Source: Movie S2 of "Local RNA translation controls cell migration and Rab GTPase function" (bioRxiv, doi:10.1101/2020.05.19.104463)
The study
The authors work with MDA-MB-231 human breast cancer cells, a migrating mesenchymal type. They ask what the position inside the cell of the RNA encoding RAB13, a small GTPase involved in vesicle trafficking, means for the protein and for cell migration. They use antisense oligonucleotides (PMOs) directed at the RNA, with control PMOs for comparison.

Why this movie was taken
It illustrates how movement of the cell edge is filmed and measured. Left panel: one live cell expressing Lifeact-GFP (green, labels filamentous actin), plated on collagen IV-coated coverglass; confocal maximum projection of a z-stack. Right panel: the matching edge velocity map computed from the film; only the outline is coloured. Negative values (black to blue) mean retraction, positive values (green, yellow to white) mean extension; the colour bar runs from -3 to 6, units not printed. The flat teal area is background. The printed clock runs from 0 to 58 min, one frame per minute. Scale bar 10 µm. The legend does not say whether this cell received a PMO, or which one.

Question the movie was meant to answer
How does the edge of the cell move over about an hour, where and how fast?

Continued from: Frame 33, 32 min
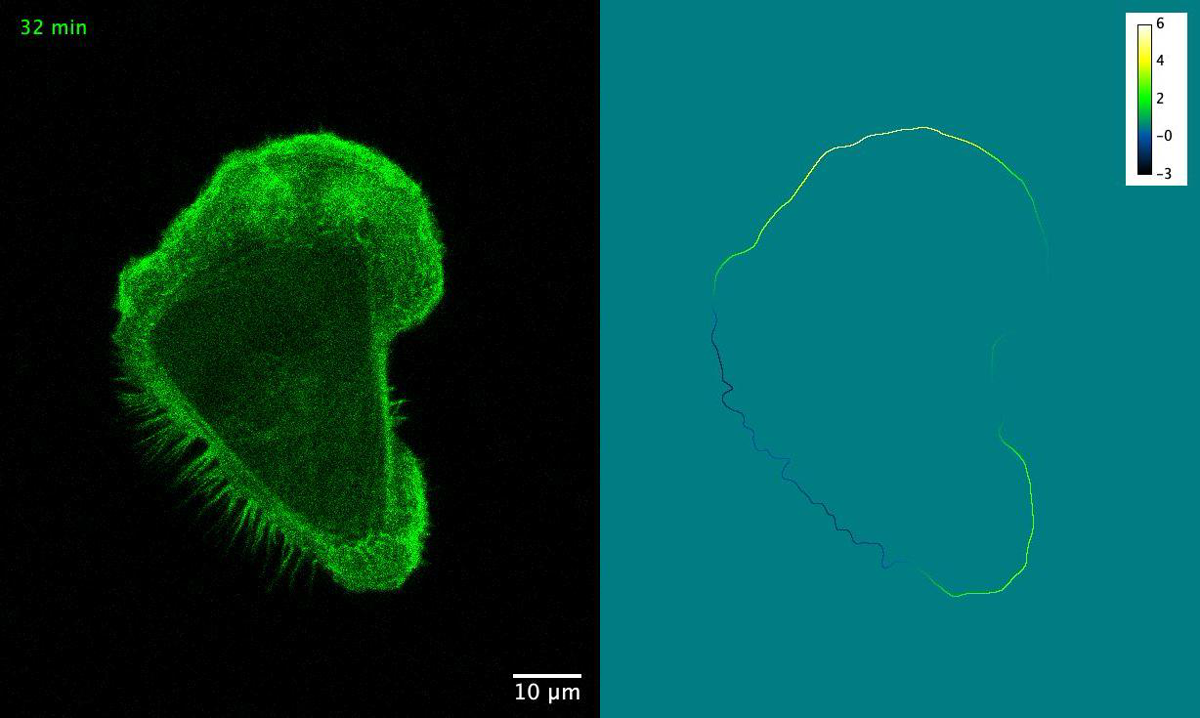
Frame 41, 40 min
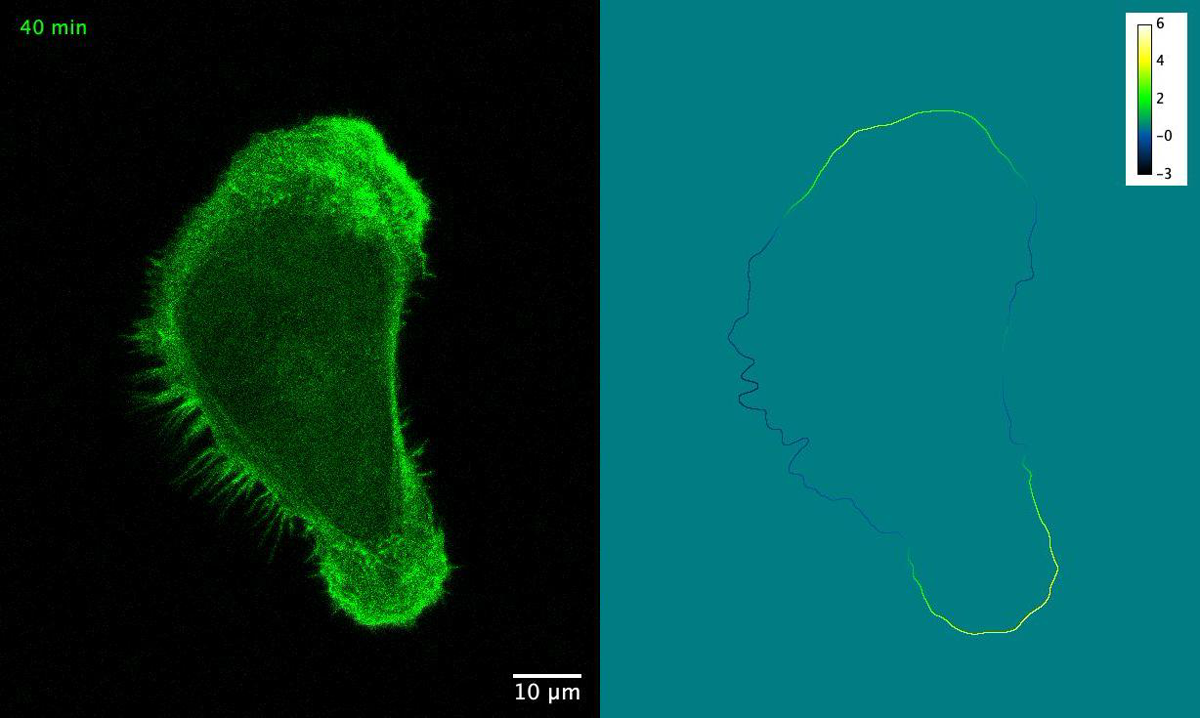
The cell becomes bipolar: two opposed ends compete while the flanks between them contract, stretching it from about 70 to 78 µm. The dome's tip gained only about 2 µm while both its sides drew in several micrometres. Its F-actin patches merged into one dense mass by 35-36 min, which then shifted to the waist side as folded ridges by 39-40 min. This probably reflects ruffling with poor net adhesion, or compaction of withdrawing lamella.

Along the waist the dome's overhang vanished, leaving a smooth, concave F-actin bundle from dome to base, probably contractile and anchored at both ends.

The lamella climbing the old flank briefly bulged outward, then receded onto fibres, so it was transient. F-actin assembly instead rebuilt the base corner as a rounded lobe, which advanced steadily from 34 to 39 min (about 6.5 µm, 1.3 µm/min) after losing about 1 µm, then paused.

The 32-min map's strong extension beside the shoulder reflects advance already made, since little more followed there; its base extension fits both past and present motion.

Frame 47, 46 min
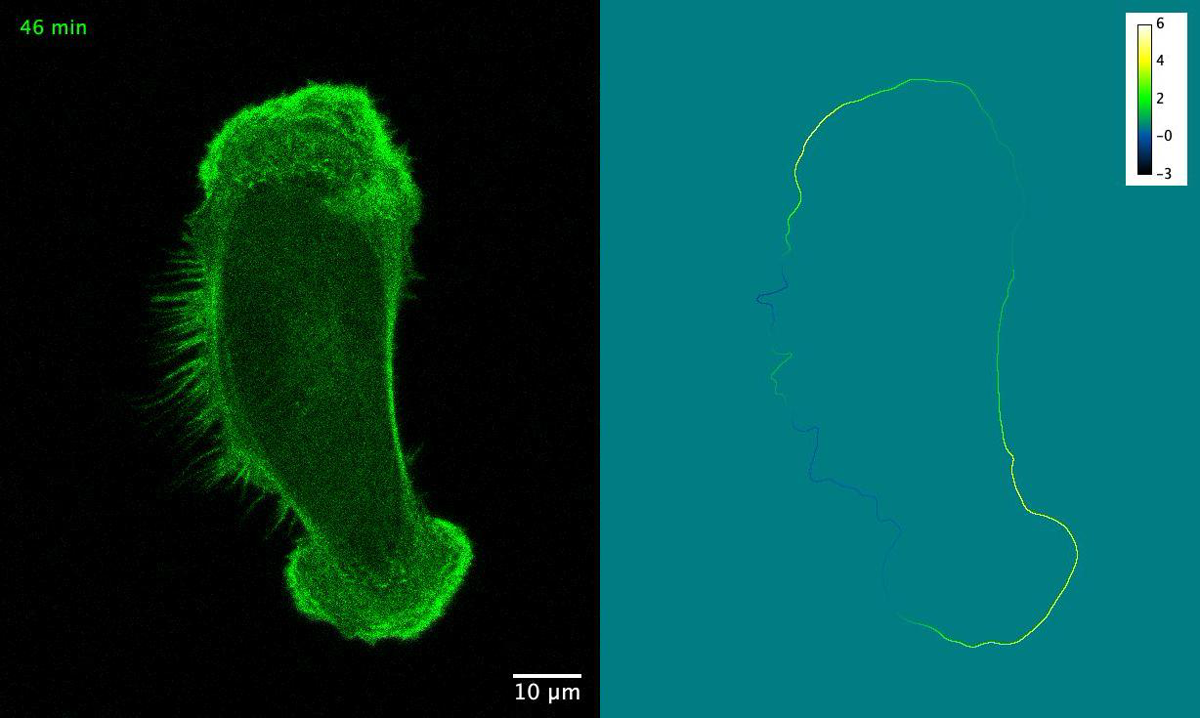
The cell protrudes from both ends at once and narrows between them, lengthening by about 7 µm to roughly 85 µm. In the dome, F-actin assembly moved from the folded waist side to the tip and fibre-side corner by 43 min. The tip then surged about 4 µm by 45 min, nearly 3 µm of it in the last minute, and the corner swung outward. The old folds mostly thinned, so they were probably withdrawing lamella. By 46 min fine arcs and a punctate inner border organise the lamella, probably through retrograde flow and compaction.

The base lobe spread steadily sideways, from about 19 to 27 µm, behind a newly dense rim, while advancing only about 2 µm.

Between them, the fibre-side flank withdrew about 7 µm from nearly fixed fibre tips, while the waist bundle barely moved. Contraction, stretching by the two fronts, or both could explain this.

The 40-min map fits these sites: the base and flank kept moving as they had before, whereas the corner's mapped extension came mainly afterwards.

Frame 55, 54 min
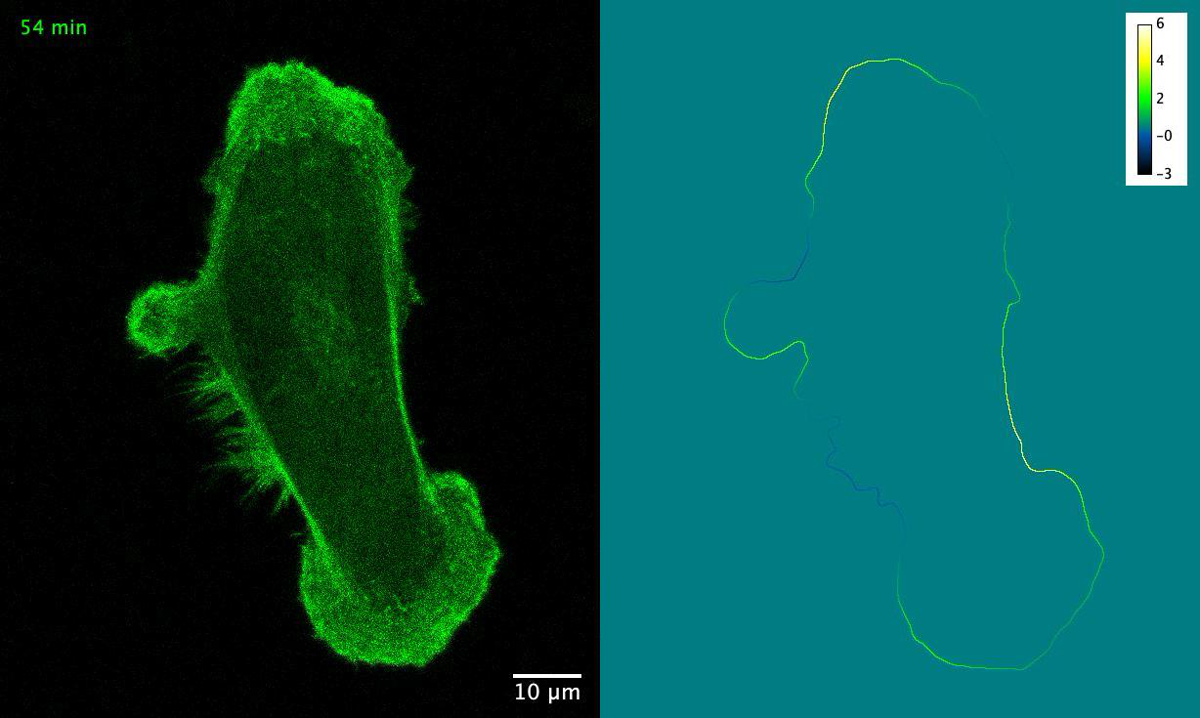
The cell goes on stretching between two opposed fronts, reaching about 93 µm, and it also opens a third protrusion on its contracting fibre-side flank. By 49-50 min neighbouring retraction fibres had drawn together into a fan. A bud then appeared at its tip and swelled by 54 min into an F-actin-rimmed knob about 10 µm across, joined by a cytoplasm-filled neck. This is probably actin-driven re-protrusion where old fibres still grip collagen, as in the earlier reversal; a pressure-driven bleb gaining a cortex is an alternative.

Dome and base each advanced about 3 µm. The dome narrowed as the cell body moved roughly 6 µm into its lamella. Its waist-side F-actin spread down the flank until about 51 min, then collapsed by 53 min, so that protrusion was transient. Below the knob, the flank pulled in behind a straight bundle, probably contractile. The opposite waist bundle bowed outward by 1-2 µm, so it yields slowly.

The 46-min map still carried the corner's earlier surge and the flank's earlier withdrawal, so its long average hid both the corner's reversal and the knob's start.

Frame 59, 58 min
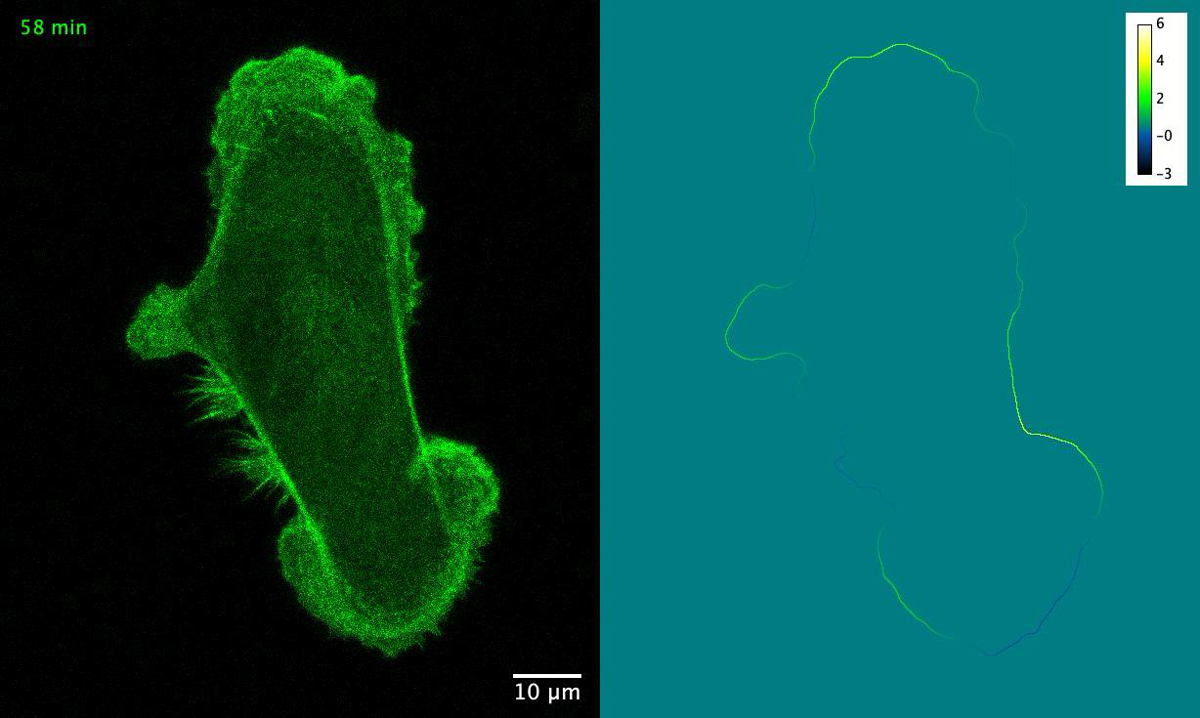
The cell stops lengthening, at about 92 µm, and its base end turns protrusion sideways. The base tip withdraws 1-2 µm and its waist-side corner collapses after ruffling at 55 min, leaving short spikes. Meanwhile a rim-dense F-actin lobe climbs about 5 µm up beside the waist and another spreads about 3 µm outward on the fibre side. The dim cell body moves several micrometres into the base, narrowing the lamella between the lobes, which may reflect competition for actin or adhesion.

The dome advances about 2 µm with cytoplasm close behind. By 58 min it has fine bundles at its inner border and a ragged F-actin frill outside the waist-side bundle, so protrusion has returned there.

The knob's tip stalls and its dense rim disperses by 57-58 min, yet it persists while cytoplasm fills its neck. That favours an attached protrusion over a short-lived bleb.

The 54-min map fits the climbing lobe, which was advancing before and after that frame. It coloured the waist bundle as fast too, yet the bundle drifted outward by only about 1.5 µm, so mapped colour is a poor guide to absolute speed here.

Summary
This MDA-MB-231 cell moves its edge by local contests between F-actin assembly, collagen adhesion and contraction; only F-actin and edge motion are imaged, so the molecular drivers are inferred. From 0 to 9 min one flank advanced about 1 µm/min behind a dense lamella while the opposite shoulder collapsed. The small lobe then withdrew in a burst (11-12 min), leaving long retraction fibres and a bundle-lined rear, but the front slowed rather than quickened. Between 13 and 24 min the cell reversed: the rear bundle vanished, F-actin-rich lobes grew among old fibres and merged into a new front, and the former front became a fibre row. That front became a dome by 27 min. By 40 min a rebuilt base lobe opposed it, and the cell stretched from about 70 µm (32 min) to 93 µm (54 min) between bundle-lined flanks, then held that length. A knob budded from its fibre-side flank (50-54 min) and base lobes spread sideways (58 min). Its outlined area grew by about 40% after 14 min, but its centre moved about 15 µm toward the first front and then partly back, a net 13 µm in an hour: it spread and elongated without settling on one direction.

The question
Largely answered for where, less for how fast. Fast motion occurs in shifting sectors rather than around the whole edge. Extension concentrates at F-actin-rich fronts: the early flank (0-9 min, about 1 µm/min), the fan lobe (17-21 min, about 3 µm/min), the dome (24-27 min, 1.7 µm/min; a brief surge near 3 µm/min at 44-45 min) and the base lobe (34-39 min, 1.3 µm/min). Retraction peaks as the small lobe releases (11-12 min, about 9 µm in one minute). Bundle-lined flanks move slowly or withdraw. The map best fits motion averaged over roughly 8-10 min on both sides of each frame, so it shows lasting trends, blurs bursts and reversals, and seems at times to anticipate or lag the cell. Its absolute speeds stay uncertain: units are unprinted, a slowly drifting waist bundle is coloured as fast (54 min), and its outline can follow fibre tips (9-13 min). One cell of unknown treatment says nothing about RAB13 RNA.

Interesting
1. New protrusions repeatedly start among retraction fibres (17-21 min, 31-32 min, knob at 50-54 min). Residual adhesions may seed protrusion, giving the cell a short memory of where it has been. However, much of the long fibre row stayed quiet (28-58 min) and the base lobe grew from existing lamella, so fibres are not sufficient or always needed. Confidence: low to moderate. Test: image paxillin and active β1 integrin with Lifeact, then cut fibres by laser.

2. The rear bundle shortened and faded as protrusion resumed beyond it (13-17 min), while bundle-lined flanks later mostly stayed quiet. Contractile bundles may suppress local protrusion, but protrusion could instead dissolve the bundle, the waist bundle drifted outward by about 3 µm (48-58 min), and an F-actin frill did return outside it by 58 min. Confidence: low to moderate. Test: laser ablation or local optogenetic RhoA control with a myosin II reporter.

3. Two fronts persisted for about 20 min (37-58 min) without either winning. Weak long-range inhibition between them, or firm adhesion at both ends, could explain it. Confidence: low, from one cell. Test: Rac1 biosensor and traction-force imaging across many cells, then photoinhibition of one front.

